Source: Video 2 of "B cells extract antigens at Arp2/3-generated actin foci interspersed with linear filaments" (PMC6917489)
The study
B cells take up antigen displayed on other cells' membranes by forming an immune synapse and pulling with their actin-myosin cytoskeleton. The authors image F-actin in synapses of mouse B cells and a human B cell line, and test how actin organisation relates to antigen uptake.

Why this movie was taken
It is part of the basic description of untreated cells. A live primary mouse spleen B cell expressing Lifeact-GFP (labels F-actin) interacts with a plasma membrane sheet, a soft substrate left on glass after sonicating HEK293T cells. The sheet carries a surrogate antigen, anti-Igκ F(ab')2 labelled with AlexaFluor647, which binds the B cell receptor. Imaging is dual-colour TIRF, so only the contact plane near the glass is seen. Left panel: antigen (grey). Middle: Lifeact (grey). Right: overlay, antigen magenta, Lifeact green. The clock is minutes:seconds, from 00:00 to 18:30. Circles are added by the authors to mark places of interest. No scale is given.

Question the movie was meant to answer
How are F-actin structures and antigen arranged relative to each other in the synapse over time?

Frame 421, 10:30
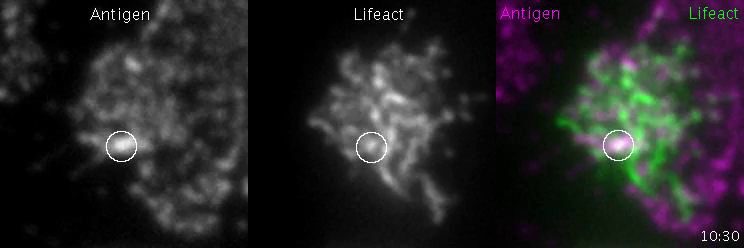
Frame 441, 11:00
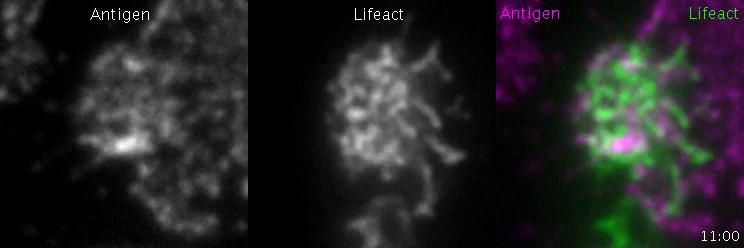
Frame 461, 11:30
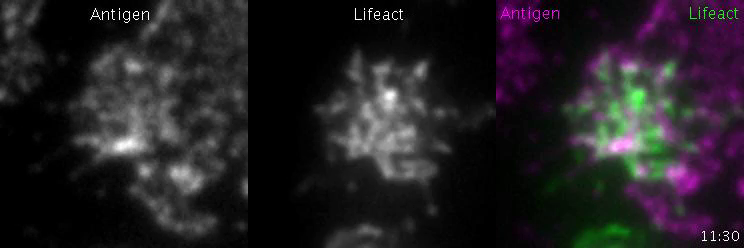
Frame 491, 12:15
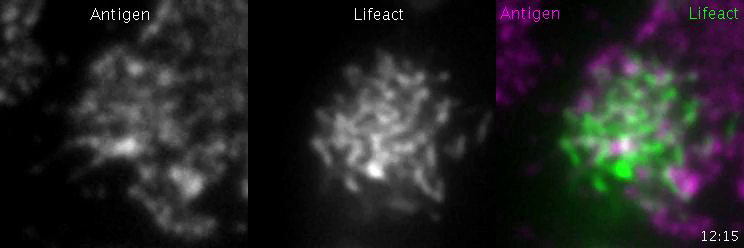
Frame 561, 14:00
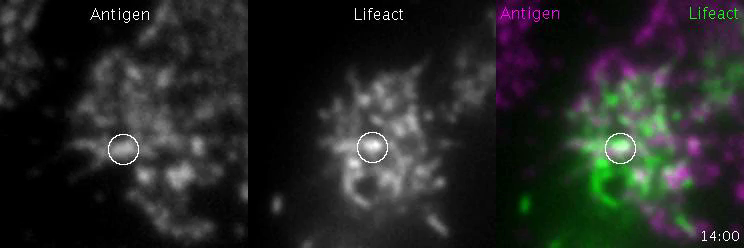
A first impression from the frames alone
Short-lived F-actin foci recur at one antigen site, and the last is the strongest. Seen: compact Lifeact foci sit on the same part of the bar at 10:30, 13:30, 14:00-14:15, 14:45, 15:30 and 17:30, with intervening views showing mesh, ribbon or no focus. The 10:30 focus is modest, 15:30 is bright and 17:30 is the brightest at this site. Inference: the gathered antigen may act as a local memory that re-nucleates actin, perhaps by repeated BCR signalling to Arp2/3, with pulses that strengthen after failed attempts to remove antigen. Visits about 15-45 s apart between 13:30 and 15:30 suggest pulsing, but 15 s sampling could alias a faster rhythm. The circles also draw attention to this site.

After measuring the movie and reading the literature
Actin spots favour one old antigen patch late
In one B cell, the brightest actin spot sat on one long-held antigen patch in 7 of the last 21 images, more than chance predicts, but the other antigen patches did not do this and no pulse or memory was shown.

The first reader saw short actin foci return to one antigen bar and grow stronger, and read this as a memory. Return late in the film is real. The growth and the memory are not supported: only 1 of 8 antigen clusters measured in this contact behaves this way, and neither other film with an antigen channel repeats it.

The film is 75 images, 15 s apart. With foci found on Lifeact alone, the brightest focus in the contact lies on the bar in 7 of the last 21 images, two of them uncircled, against about 0.5 expected. In the 49 images from 1:15 to 13:15 it did so once. The late window was chosen after looking, but scanning all places, start times and lengths still gives an excess no shuffle matched in 400. That scan also exposes a rival: a place with about half the antigen, near (144,92), leads at most window lengths. Hot spots therefore do not require dense antigen.

What changed at the bar is mainly its actin level. Lifeact relative to the cell rises from about 1.2 to 1.8, giving the highest average of any sampled position with modest relative variation. With position means removed, the excess falls to 1 of 21, or 4 of 21 for the top three (p 0.04), so slight extra burstiness remains possible. My inference is ordinary turnover of seconds-long foci on an actin-rich patch. Why it became rich is untested: antigen was bright from 5:00, other dense clusters lack foci, and the contact shifted, so local topography is a strong rival.

The foci show no significant upward trend (p 0.29) and no rhythm, and antigen does not dip reliably with them. The 17:30 focus is clipped.

In Video 12, clusters receive no more bright foci than random places. In Video 11 an apparent excess came from the drawn arrow; without it about 1.1 against 0.9. Anti-MHC I cells also show weak return of foci to the same place.

The paper circles these very events and calls the association transient and stochastic. Its figures for primary cells, including the supplements to Figures 1, 3 and 4, do not count visits per site. Arp2/3 foci at fixed receptor sites are known in T cells, and antigen prolongs B-cell actin patches on gels. What is left is a delayed preference at one site in one cell, worth only a fast-imaging check across many clusters.

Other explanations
1. Local memory that re-nucleates actin, with pulses growing after failed pulls (about 7%). For: 7 of 21 late top peaks at one place. Against: 1 of 8 clusters only; no trend (p 0.29); no rhythm; bar antigen was already 159 by 5:00 (peak 191) without extra foci until 13:30; antigen at focus frames changes -3% (p 0.12), so failed pulls are not shown; no repeat in Videos 11 and 12.

2. Topography, TIRF proximity at the sheet edge, or contact shift (about 25%). For: the contact moves down and right, the bar is at a ragged edge, and similar antigen elsewhere lacks foci. Against: the bar was well inside the contact in nearly all earlier frames. Not testable without a membrane or height channel.

3. Generic positional persistence without antigen (can coexist). For: (144,92), at about half the bar's antigen, is also a hot spot; peaks in three anti-MHC I cells return 1.6-2.5 times above chance at 10-40 s. The anti-Igk region gave 5.8-7.9, but its mask may cover several cells and static structure.

4. Selection by the circles (below 5% for the late excess). Two of the seven hits are uncircled and rings were filled, but the site was still picked from circled events.

5. Bleed-through (below 3%): antigen at the fixed site falls late while Lifeact stays high.

6. One continuous blinking focus (about 5%): unlikely from reported lifetimes, not excluded at 15 s.

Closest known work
Nearest: PMC6917489 (source, opened). Same cell and same circled foci, described as transient and stochastic. Left as new: only the count (7 of 21 late top peaks at one site, 0-1 per window before) and its delay.

PMC4355629 (opened in passages): T-cell foci are made de novo by WASP and Arp2/3 at receptor clusters, can be patterned by anti-CD3 dots and are lost with CK666. Same: receptor sites dictate foci. Differs: T cells on glass; no delayed recurrence.

PMC6599028 (opened in passages): B-cell actin patches extract antigen on gels; antigen increases their lifetime. Differs: gels, central patches; repeat visits to one cluster not found in the passages read.

PMC10715734 (opened in passages): N-WASP/Arp2/3 inner foci move inward during B-cell contraction. Differs: moving foci, first minutes.

PMC8236648 (opened in passages): WASp stabilises central foci in germinal-centre B cells.

PMC12107191 (opened in passages): timing of antigen extraction; no actin recurrence in the passages read.

PMC10202956 (abstract only): oscillating podosomes in immune cells.

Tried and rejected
- Antigen dips as failed pulls: bar -3% (p 0.12), surround -1.1%. Detrended Lifeact-antigen correlation -0.39, but -0.25 (p 0.16) after normalising to the cell.
- Ranking by contrast over local background: no site hits, but it favours contact edges; replaced by interior-only versions.
- Video 11: 3 Lifeact and 4 ARPC2 peaks at the arrowed cluster, inside the random range (3.2 and 2.8). The cluster test there first gave p 0.013, but the "cluster" at (197,78), hit in 44 of 44 time points, lies on the drawn arrow. Without it the mean is about 1.1 against 0.9 at random, so no repeat is claimed. The same position's trace in a check is also void.
- Video 12: mean 0.3 against 0.58 at random, p 0.84; it lasts only 54 s.
- Whole-movie uniform null: the bar's 7 top-1 hits from 5:00 equal the largest of 200 shuffles, while the overall best place, (143,93), had 8.

